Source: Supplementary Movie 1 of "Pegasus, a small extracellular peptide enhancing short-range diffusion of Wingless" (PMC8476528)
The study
The authors characterise Pegasus (Peg), a secreted 80-amino-acid peptide made in the developing Drosophila wing, and ask what it does to the signalling protein Wingless (Wg), using mutants, fixed tissue, biochemistry and live imaging.

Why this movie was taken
It is the wild-type half of a fluorescence recovery after photobleaching (FRAP) pair; the other movie shows a peg null disc. Wing imaginal discs from wandering third-instar larvae were dissected and kept in culture medium. Green is WgGFP, switched on with ptc-GAL4 and UAS-Gal80ts 24 h before dissection; the cells expressing it are the source. A rectangular region beside the source was bleached with a 405 nm laser after the first z-stack. Confocal stacks of 7 sections were taken every 30 s with a 63x objective. The supplement describes the movie as starting immediately after bleaching; whether the pre-bleach stack is included is unsure. No clock or scale bar is printed.

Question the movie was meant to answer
How does WgGFP signal in the bleached region next to the source behave over the minutes after bleaching, when Peg is present?

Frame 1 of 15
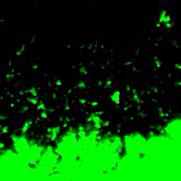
The wing disc epithelium is split here into cells that make WgGFP and neighbours that only receive it. The ptc-GAL4 cells have expressed the transgene for about a day and form the source, so loaded that their signal saturates and hides changes within it. Wg carries a lipid, so it does not diffuse freely like a simple soluble protein. From other work, Wg leaves cells with help from Evi/Wntless, is handed between glypicans such as Dally-like and Frizzled receptors, and is endocytosed and degraded by receiving cells. Peg, itself secreted, is present in this wild-type disc.

Beside the source, WgGFP appears as discrete puncta, dense within the first few cell widths and sparse farther away, as expected for a protein spreading from a local source while being captured and cleared. The puncta are probably endosomes plus surface-bound or extracellular clusters, which this marker cannot separate. The isolated bright clump far from the source is unexplained.

Because receiving cells should not make WgGFP, signal returning after bleaching must arrive from the source, unbleached flanks or other depths. No clean-edged rectangle is evident, and puncta persist near the source, so this frame alone cannot settle whether it precedes or follows the bleach.

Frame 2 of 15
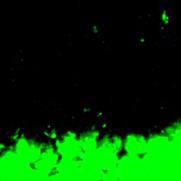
The receiving cells have lost nearly all their WgGFP fluorescence in a single step, from the first cell rows outward through every row that was rich in puncta. Endocytosis and degradation would not clear so many puncta together in about 30 s, so this is the bleach, and frame 1 was almost certainly the pre-bleach stack. The Wg itself should mostly remain on surfaces and in endosomes, only dark, so what returns will report exchange and new arrival rather than refilling of an empty tissue.

The source cells stay saturated and keep the same dark gaps, which argues against drift or a focus change, although their fringe is trimmed, probably by the bleach edge. A few puncta sit within a cell or two of the source; they could be survivors or the first new arrivals. The distant clump persists but smaller, and two puncta at a similar distance from the source, well apart from each other, were not evident before. That tissue held almost nothing in frame 1, so the bleach need not reach it: the clump may lie outside the bleached region, and the new puncta may have come from another depth. With darkening across the whole field width, the source is the main visible reservoir, but the far side could supply some signal too.

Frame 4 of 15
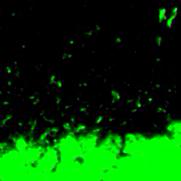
The receiving cells are regaining WgGFP fluorescence within about a minute of the bleach. By the first 30 s step, puncta had reappeared several cell rows out. By now they are more numerous, densest beside the source and thinning with distance, so the original graded pattern is returning. That bias favours resupply from the source, helped by its fringe refilling with signal, more along one half of the border than the other.

The signal did not advance as a clean front: in the first step the near and distant rows each regained roughly a fifth of what they had lost. Many returning puncta also sit where puncta lay before the bleach, and the largest near-source body reappeared in its old place, smaller and dimmer. So part of this first return is probably existing endosomes or surface clusters becoming visible again, by taking up unbleached Wg, by GFP leaving a reversible dark state, which can take only seconds (PMC4169462), or by vesicles changing depth. Fast-moving Wg could explain the distant return too, but it is not required. Between the two post-bleach frames few puncta can be matched, so single tracks are unreliable. Short curved streaks near the source may be Wg along cell membranes or protrusions.

The distant clump is now two brighter bodies, too strong and remote for simple spread from the source. Peg's contribution needs the mutant comparison.

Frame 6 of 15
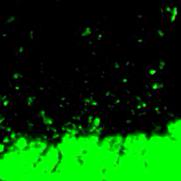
The receiving cells closest to the source are gaining WgGFP while those farther out mostly redistribute it. After a slight dip, signal in the first rows rose to more than half of its pre-bleach level, whereas mid-field and distant rows changed little in total, though several of their puncta are brighter. The fast return everywhere may therefore be giving way to slower supply beside the source. Few puncta keep their place over even 30 s, which fits endosomes being transported or changing depth, though surface clusters that form and disperse would look similar. An exception is one distant body that stays near one spot and brightens.

At the source border, hazy fringe signal has receded along one stretch while small puncta and one large body have gathered beside it. Wg may be leaving source cells in packets, but no release is resolved, and a depth shift could contribute. The main dark clefts in the source persist, so gross drift is unlikely.

The earlier "densest beside the source" holds mainly for one half of the border; along the other, a nearly empty strip separates the source from brighter puncta several cell rows out. Their supply is probably not simple spread across that strip in this plane. The distant clump has shrunk again, consistent with a mobile or out-of-plane object.

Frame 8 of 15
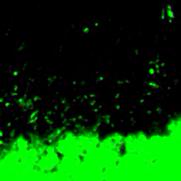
WgGFP is building up again in the first several receiving cell rows, about three minutes after the bleach. Small puncta there are more numerous, especially beside the half of the source with the hazy fringe, while distant tissue holds fewer and fainter ones. This steeper grading fits local supply from the source better than uniform recovery of GFP from a dark state, though puncta changing depth could still contribute.

Along that half, source signal broke into lumps and then became haze and short streaks, and the large body beside the border is gone. Its WgGFP may have dispersed into smaller carriers, but no splitting is resolved. The long clefts in the nearby source changed too, so local cell movement or a depth shift is possible; the earlier argument from stable clefts now holds only for the other half, where the sparse strip also persists.

Two bright bodies several rows out from that half stayed nearly in place throughout, so a less mobile pool, perhaps large endosomes, coexists with the fast-changing puncta.

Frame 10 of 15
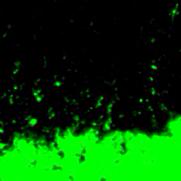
The receiving cells are redistributing WgGFP rather than clearly gaining more overall, about four minutes after the bleach. In the first several rows, scattered small puncta have given way to fewer, larger clusters, including a large body beside the hazy-fringed half of the source. Endosome fusion or surface clustering could do this, but no merger is resolved and depth changes could mimic it. Distant tissue brightened briefly at frame 9, when several strong bodies were visible, including an elongated one near the distant clump, and lost most of them by the next frame. One distant body that had held its place for about two minutes disappeared in that step. Such abrupt changes suggest vesicles or cells moving in and out of the imaged depth, so the graded pattern holds without a lasting far-field rise.

Near the middle of the border, signal has stayed at one site and now forms a broken streak reaching a few rows outward. It may lie along a cell membrane or a protrusion; directed transport is not shown. A few puncta also occupy the sparse strip, so that gap was not fixed.

The two "less mobile" bodies did not last: one shifted and both shrank into a chain of smaller puncta, so the site persists better than the objects, weakening the case for a stable pool.

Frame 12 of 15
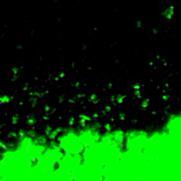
The receiving cells nearest the source are gaining WgGFP again, about five minutes after the bleach. Puncta became more numerous along the border within the first 30 s, then partly gathered into fewer, brighter bodies, while most distant tissue stayed dark. A gain confined to this band favours supply from the source and retention nearby, probably by receptor or glypican binding and endocytosis, although puncta entering from other depths could add to it. Rows beyond the formerly sparse strip also filled, so recovery is now more even along the border, though the cells touching that part of the source still hold little.

Along the other half, the hazy fringe resolved into curved and ring-like profiles with dimmer centres. These could be WgGFP on cell membranes or large vesicles; release is not resolved.

The mid-border streak vanished within 30 s, making a lasting protrusion less likely. A bright body near the distant clump appeared and faded just as quickly, at almost the spot where one had shown a minute earlier. A structure there that goes in and out of the imaged depth is more likely than Wg spreading from the source.

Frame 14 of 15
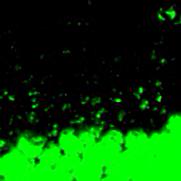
The receiving cells are holding a near-source band of WgGFP rather than extending it, about six minutes after the bleach. Many puncta in the band became smaller or dimmer within 30 s, then brighter clusters reappeared over much the same rows. Removal and resupply across so many cells seems unlikely in that time, so vesicles or tissue changing depth probably contributed. The gain I described at frame 12 should therefore be read cautiously, since this swing is of similar size. Distant tissue gained only faint, scattered puncta, consistent with capture and endocytosis close to the source.

A few rows out from the sparse half, several bright bodies kept their places throughout this minute, which favours local retention even if their contents exchange. Two of them now look like the earlier two-body site, but they lie closer to the source, so they are probably different structures. The cells touching that border still hold little.

Along the other half, the ring-like profiles blurred and largely disappeared, leaving a curved profile against the source and a small group of puncta beside a cleft. These may be membrane or vesicle pools, but no release into receiving cells is resolved.

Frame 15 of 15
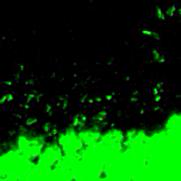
The receiving cells keep their near-source band of WgGFP about six and a half minutes after the bleach, while its contents are still being rearranged. Puncta occupy much the same rows, but many are now short rods or curved bodies, perhaps tubular endosomes or Wg along cell edges.

Beyond the sparse border, the pair of bright bodies has faded to faint puncta, yet another bright body about a cell width away kept its place. Retention there is therefore partial and differs between structures. Cells touching that border remain nearly empty. Of two elongated bodies near the distant clump, one reappeared in one step where similar bodies had come and gone before, and the other brightened at a site that already held signal. Recurring, fixed sites point to a local structure rather than graded spread from the source.

Along the other half, the curved profile has blended into the source and a small ring-like body lies just outside. Release is possible but unresolved, especially as source clefts lengthened, suggesting cell movement or a depth shift.

Overall, recovery is fast, patchy and concentrated near the source, where signal is about two-thirds of its pre-bleach level. That fits local supply and capture, but Peg's contribution needs the mutant comparison.

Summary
The ptc-GAL4 source cells make WgGFP, and neighbouring cells receive it as puncta, probably a mix of endosomes and surface or extracellular clusters. Frame 1 (0 min) shows these puncta dense beside the source and sparse farther out. By frame 2 (0.5 min) nearly all had gone dark in one step, too fast for degradation, so frame 1 is almost certainly pre-bleach.

Receiving cells regained puncta within 30 s of the bleach, several rows out and without a clean front, and were graded again by frame 4 (1.5 min). Many of these first puncta lay at pre-bleach sites, a match that had largely gone by frame 5. From then on the gain was strongest beside the source: a band in the first several rows was rebuilt by frame 8 (3.5 min), fuller at frame 12 (5.5 min), dipped at frame 13, and was present at frame 15 (7 min), while most distant tissue stayed dark.

This fits supply from the source plus capture nearby. From other work, receptors, glypicans and endocytosis do the capturing. Most puncta could not be matched between frames, though a few larger bodies held their place for one to two minutes. Depth changes probably explain some of the swings.

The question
With Peg present, WgGFP signal beside the source returns quickly but patchily. In the receiving rows just beyond the source fringe it fell to between a few percent and a sixth of the pre-bleach level, was back to about 40-60% one minute after the first bleached frame, reached about three-quarters at frame 12 and stood at about two-thirds at frame 15. Farther out the final level was nearer half, from few puncta. These are estimates: the display clips dim signal to black, the source is saturated, frame-to-frame swings rival the later gains, and the source edge crept outward by a fraction of a cell width.

In the peg null movie the same kind of bleach was followed by little lasting recovery, below about a third at every distance and with no rebuilt near-source band. That agrees with Peg helping Wg move or persist outside the source, but it is one disc of each genotype, with different source brightness and display and a sideways drift in the mutant. Neither movie separates faster movement from greater release or stability, and new arrival is not separated from puncta changing depth or GFP leaving a dark state.

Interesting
1. Cells touching one half of the source hold little WgGFP, while rows beyond hold puncta. The strip was already sparse in frame 1 and persisted, with brief exceptions, to frame 15. Wg may pass over these cells, be cleared by them, or travel at another depth. I am moderately sure of the pattern, not the cause. Full-depth stacks with membrane, extracellular Wg and Dally-like staining would test this.

2. Puncta returned near and far together after the bleach, many at their old sites, including a dimmer version of the largest near-source body. Existing endosomes or clusters may have taken up unbleached Wg, moved back into depth, or held GFP that left a dark state, which can mimic fast mobility (PMC4169462). I am fairly sure of the timing and the sites, unsure of the mechanism. Faster volumetric imaging, bleaching in fixed discs and photoconvertible Wg in the source would separate these.

3. A bright clump far from the source stayed visible through the bleach, perhaps because it lay outside the bleached region, and changed shape repeatedly. A body near it came and went at almost one spot in frames 9, 11 and 15. It could be a stray expressing cell, peripodial tissue or a Wg-laden phagocyte moving through the imaged depth. My confidence in its identity is low. Lineage, peripodial and haemocyte markers would identify it.

